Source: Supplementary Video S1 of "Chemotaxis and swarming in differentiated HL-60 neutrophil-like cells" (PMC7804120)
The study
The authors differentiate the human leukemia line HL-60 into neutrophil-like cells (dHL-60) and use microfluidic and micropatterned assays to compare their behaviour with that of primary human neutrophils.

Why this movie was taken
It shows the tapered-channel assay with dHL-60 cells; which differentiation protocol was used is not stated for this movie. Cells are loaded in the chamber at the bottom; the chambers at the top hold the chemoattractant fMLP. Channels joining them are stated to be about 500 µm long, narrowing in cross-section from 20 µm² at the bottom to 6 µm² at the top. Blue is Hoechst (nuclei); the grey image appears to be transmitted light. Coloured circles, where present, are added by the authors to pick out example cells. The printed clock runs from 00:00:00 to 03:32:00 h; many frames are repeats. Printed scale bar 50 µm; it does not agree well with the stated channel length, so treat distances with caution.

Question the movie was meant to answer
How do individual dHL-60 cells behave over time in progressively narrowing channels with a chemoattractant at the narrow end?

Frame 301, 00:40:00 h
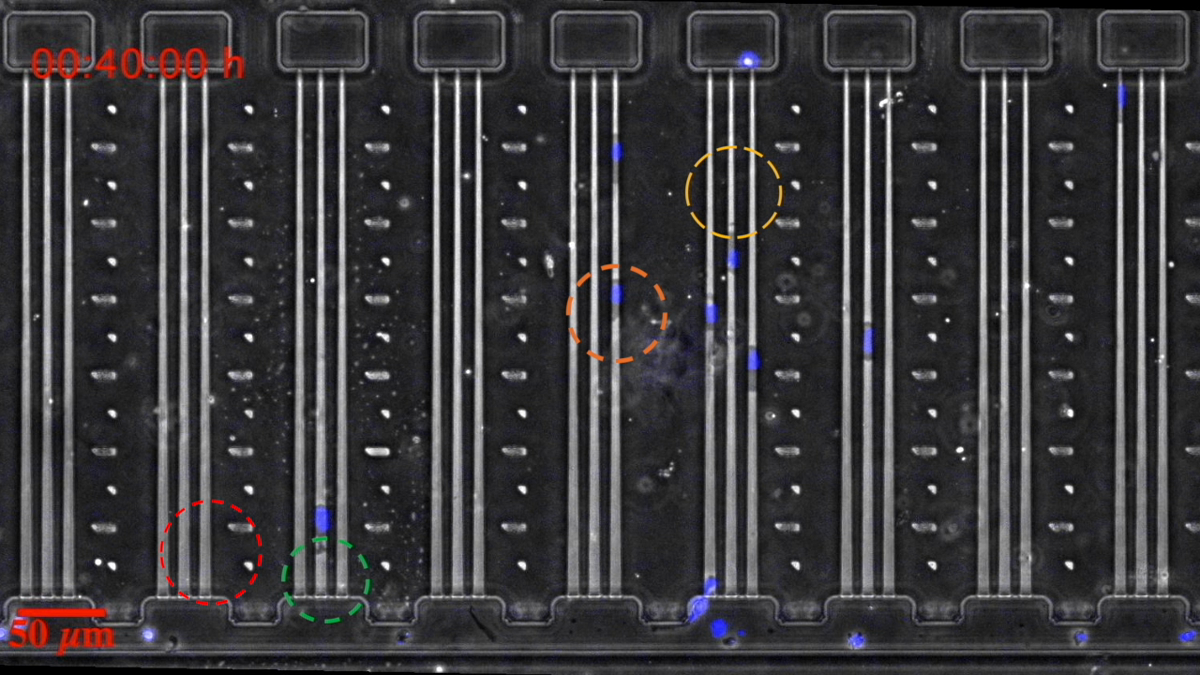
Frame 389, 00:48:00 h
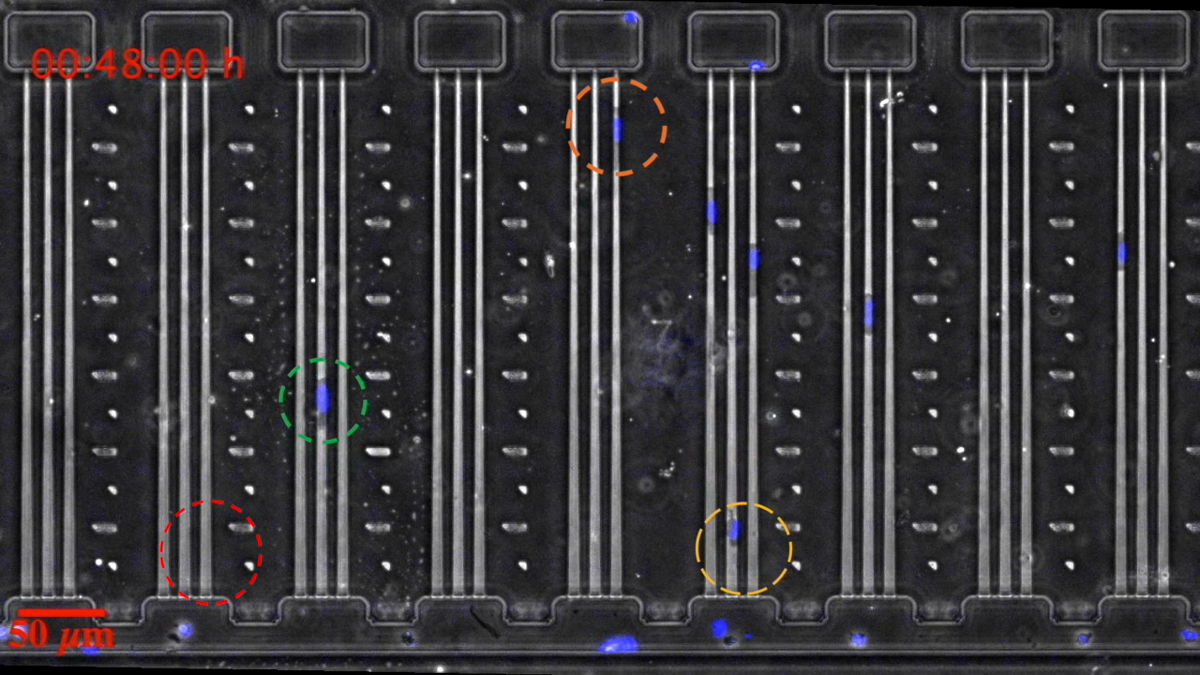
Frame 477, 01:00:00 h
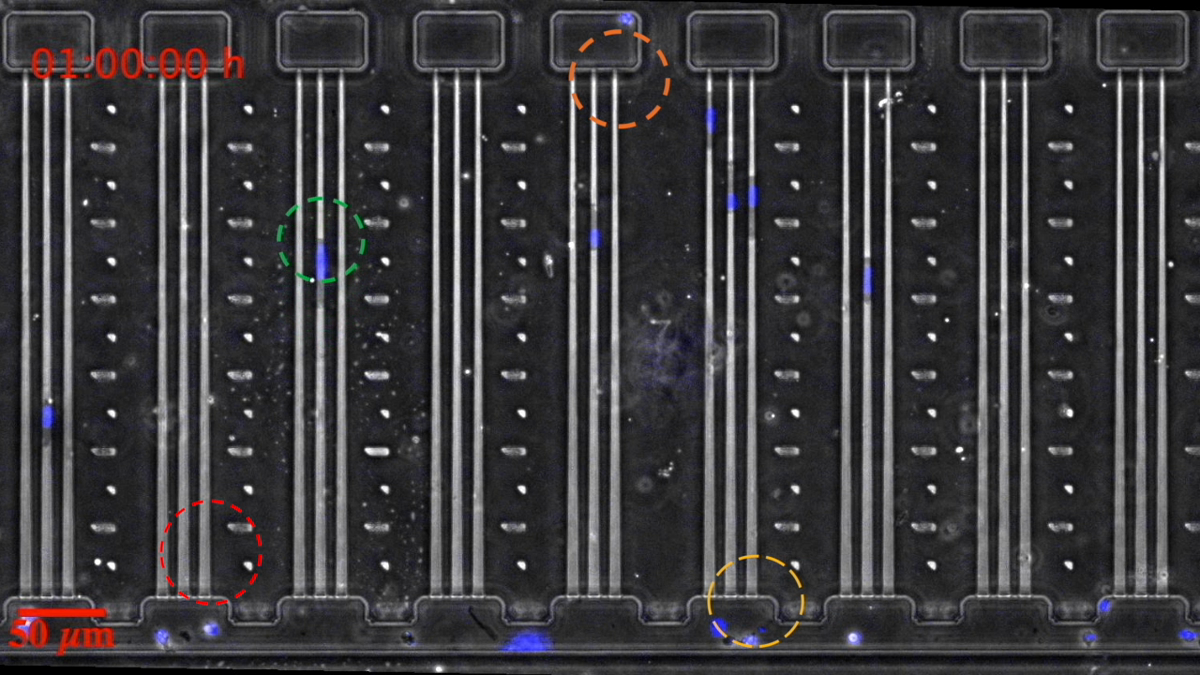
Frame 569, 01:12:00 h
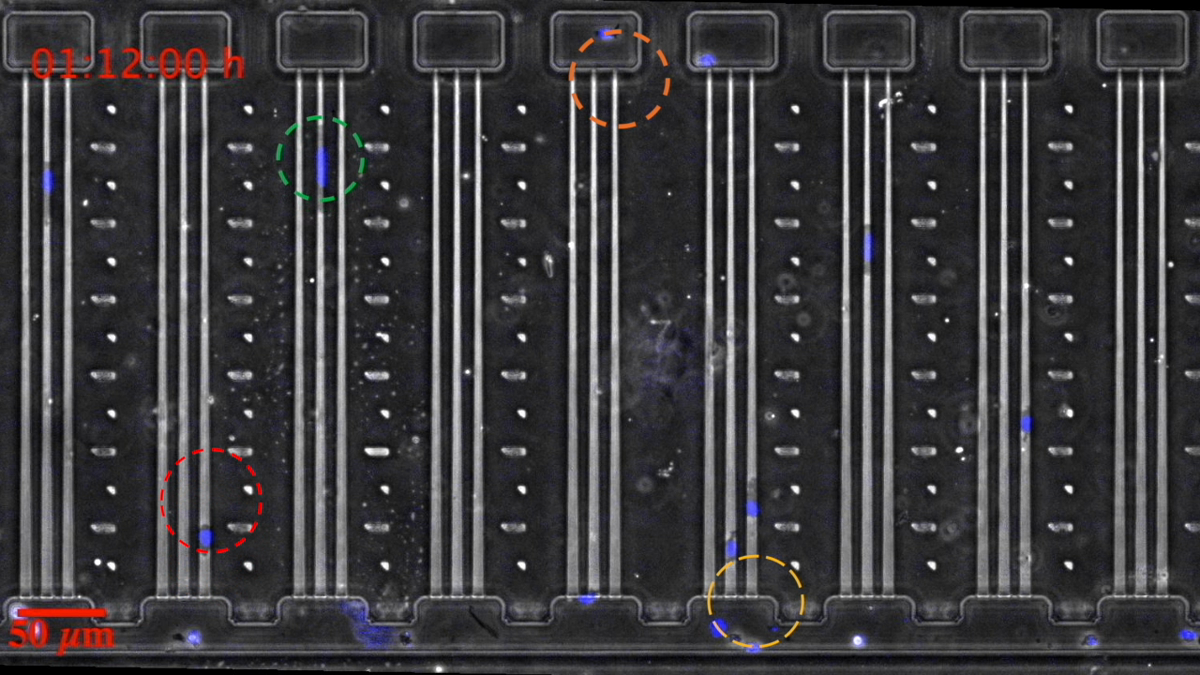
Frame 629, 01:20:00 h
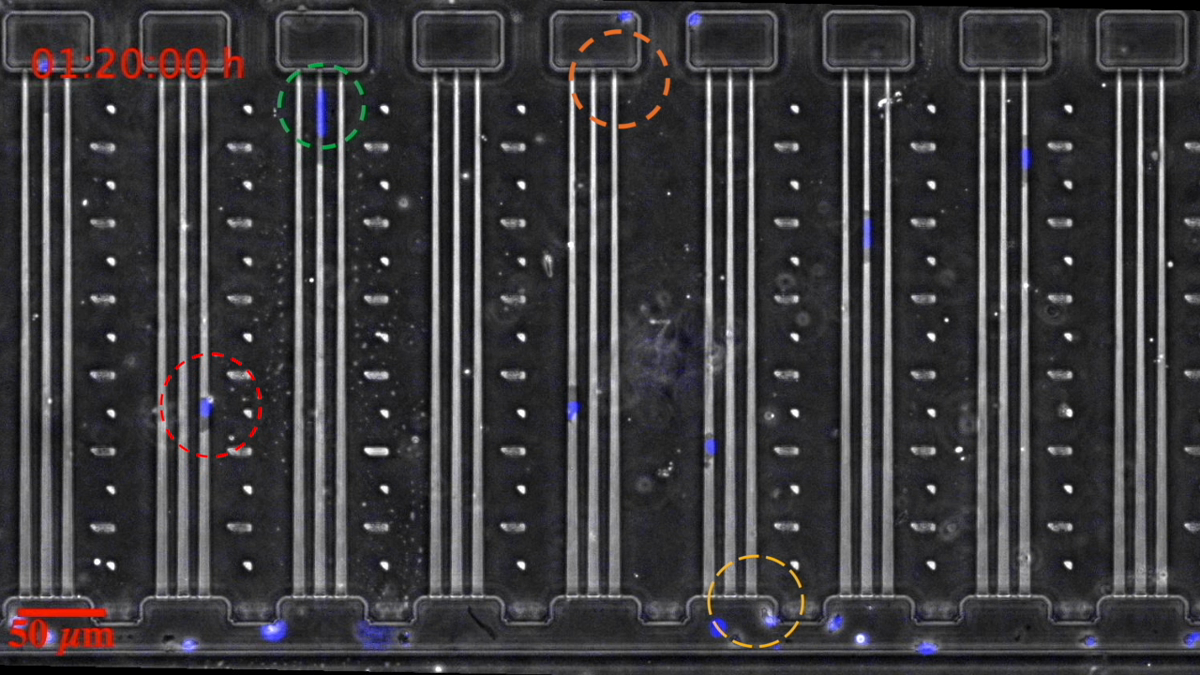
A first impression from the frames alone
Cells that leave the fMLP chamber almost always go down a different channel from the one they climbed. Seen, by my tally from the sheets: about a dozen re-entries can be scored. These include group 6 left to middle (near 36, 56 and 144 min), group 9 to a neighbouring channel, group 5 to middle (56 and 92 min), group 8 right to left, group 3 middle to right, and group 7 left to middle and then right, or middle to right. The clear exception is the first group 5 reverser, whose nucleus stayed at its own exit. Random choice among three channels would give a different channel two times in three, so this looks like an excess, though the sample is small and some identities are ambiguous. Inference: a cell may avoid its own channel because it depleted or degraded fMLP there or left a secreted signal. A simpler reading is that a cell turning along the chamber wall meets a neighbouring opening first.

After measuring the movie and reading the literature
Returning cells usually leave by another channel
In one movie, neutrophil-like cells that climbed a narrow channel into an attractant chamber and came back out used a different channel in 12 of 13 readable cases, but chance, blocked channels and wall-following could produce this, so avoidance of their own channel is not shown.

What could not be tested comes first: there is no second channel movie, gradient tracer or non-degradable ligand, so the cause is open. The claim covers one movie of differentiated HL-60 cells.

Neutrophil-like cells climb tapered channels, three to each fMLP chamber, and some later come back out. The first reader noticed that they rarely came down the channel they had climbed. That is seen. The 1,618 frames contain 54 time points, 4 min apart. Montages, chamber zooms and automatic nucleus positions gave 13 readable re-entries in seven chambers: 12 by another channel, one by the same. That one, in group 5, never left its own mouth. In the shared chambers of groups 3, 5 and 6 every candidate had climbed another channel, so swapped identities do not undo the score. Two group 7 events were set aside: one nucleus entered the right channel and was gone by 164 min, and one late exit may be a same-channel return.

An excess is not established. Random choice among three openings already gives a switch two times in three. P is 0.04 for 12 of 13, 0.08-0.11 with the uncertain events, 0.085 allowing for occupied channels and 0.26 with one event per chamber. Five switches come from group 6, and in three of those no same-channel option was free.

I favour an ordinary explanation, as inference. Cells used the opening nearest their last position in 8 of 9 clear cases (10 of 12 with ambiguous ones), several moved to the adjacent opening, and others went round the wall and met a different opening first. A toy wall-walker that rarely turns gives 4-26% same-channel exits and can match the data; at shorter persistence it gives 36% or more and cannot. Its persistence was not measured. Strict exclusion from occupied channels is also contradicted by the single same-channel return, which shared its channel with a climber.

A hint of own-channel avoidance remains: entry after 1 of 7 own-mouth frames against 5 of 7 elsewhere (P=0.10). It is a soft hand tally, and cells also passed other open mouths. The bottom-chamber comparison is not significant (P=0.12).

The paper does not score exit channel in the text read or in Figs 1-4, though its own circled retrotaxis cell switches from left to middle. The nearest opened paper, PMC7220926, shows followers taking the branch that a leading neutrophil did not, through altered gradient and resistance. PMC5507070 found no significant fMLP scavenging. Two key retrotaxis papers were not readable. The count stands; avoidance is unproven.

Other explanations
1. Chance around 2/3 with a small, clustered sample (about 25%). For: P is 0.04-0.26 depending on scoring, and the CI includes one third. Against: in six of seven chambers the first return was a switch.

2. Real avoidance of the cell's own channel through altered attractant, a secreted signal or a short refractory period (about 10%). For: group 8 lingered near its own R exit at 84-104 min and later left by L; group 6 was near its own empty L exit at 72 min and did not enter. A hand tally gave entry after 1 of 7 own-mouth frames against 5 of 7 frames at other open mouths (Fisher P=0.10), but no fixed distance rule was used, the frames are not independent, and the numbers shift with the definition of a visit. Against: group 9 first went past L and then entered it, as geometry predicts; group 3 dipped into its own mouth at 112 min, then withdrew while another cell was climbing it; group 3 cells also sat near open L at 120 and 144 min without entering, so passing an opening is not special to one's own. An Irimia-lab study found no significant fMLP scavenging (PMC5507070).

3. Identity swaps: excluded for most of the clear set because all candidates had climbed another channel; they remain for group 7.

4. Sampling artefact: a quick return into the own mouth could be missed at 4 min, which would inflate the count. Untested.

5. Internal comparison: cells returning to the bottom and climbing again look like 2 same, 2 different, against 1 and 12 at the top (Fisher P=0.12); not significant, identities uncertain.

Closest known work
PMC7220926 (opened), the nearest: same laboratory; consecutive neutrophils enter alternate branches at bifurcations (~80% of pairs; 95-100% in small channels when a leader is present, 50% for individuals), because the leader changes the gradient and raises hydraulic resistance. Same: small channels, fMLP source, avoidance of a channel used by a cell. Different: a follower avoids another cell's branch while climbing. What is left as new is only the count: 12 of 13 cells leaving the attractant chamber by a channel other than their own.

PMC5507070 (opened): fMLP reservoirs; three neutrophils seen leaving in 200 reservoirs, no significant scavenging, no stop signal. Different device, primary cells, no exit choice.

PMC8653704 (review, passages): summarises retrotaxis devices (Hamza 2014, Wang 2018); no exit-channel choice in the passages read.

PMC5789854 (passages): neutrophils in mazes converge to fMLF or diverge in IL-8/C5a; no return-route choice in the passages read.

PMC3928968 (Hamza) and PMC6258301 (Wang), the papers most likely to contain it, are not in the open collection, so unchecked.

PMC10150694: search listing only, not opened; HL60 front competition at bifurcations.

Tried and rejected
Counting the group 7 event at 148 min as a clean re-entry: rejected, since one cell had climbed in, two nuclei are seen, and the R nucleus is gone by 164 min. Division or a split nucleus in one tethered cell was considered and not resolved. Counting reversals inside channels (group 6 right at 60-72 min, group 7 middle at 116-152 min) as returns: rejected, since these nuclei never reached the chamber. A plain one-third null alone: inadequate because channels were often occupied. A perimeter walk that turns often: rejected, since it predicts more same-channel returns. My first report gave slightly wrong model ranges (36-49% and 4-22%); the values in a check are 36-43% and 4-26%. Other movies cannot test the finding.

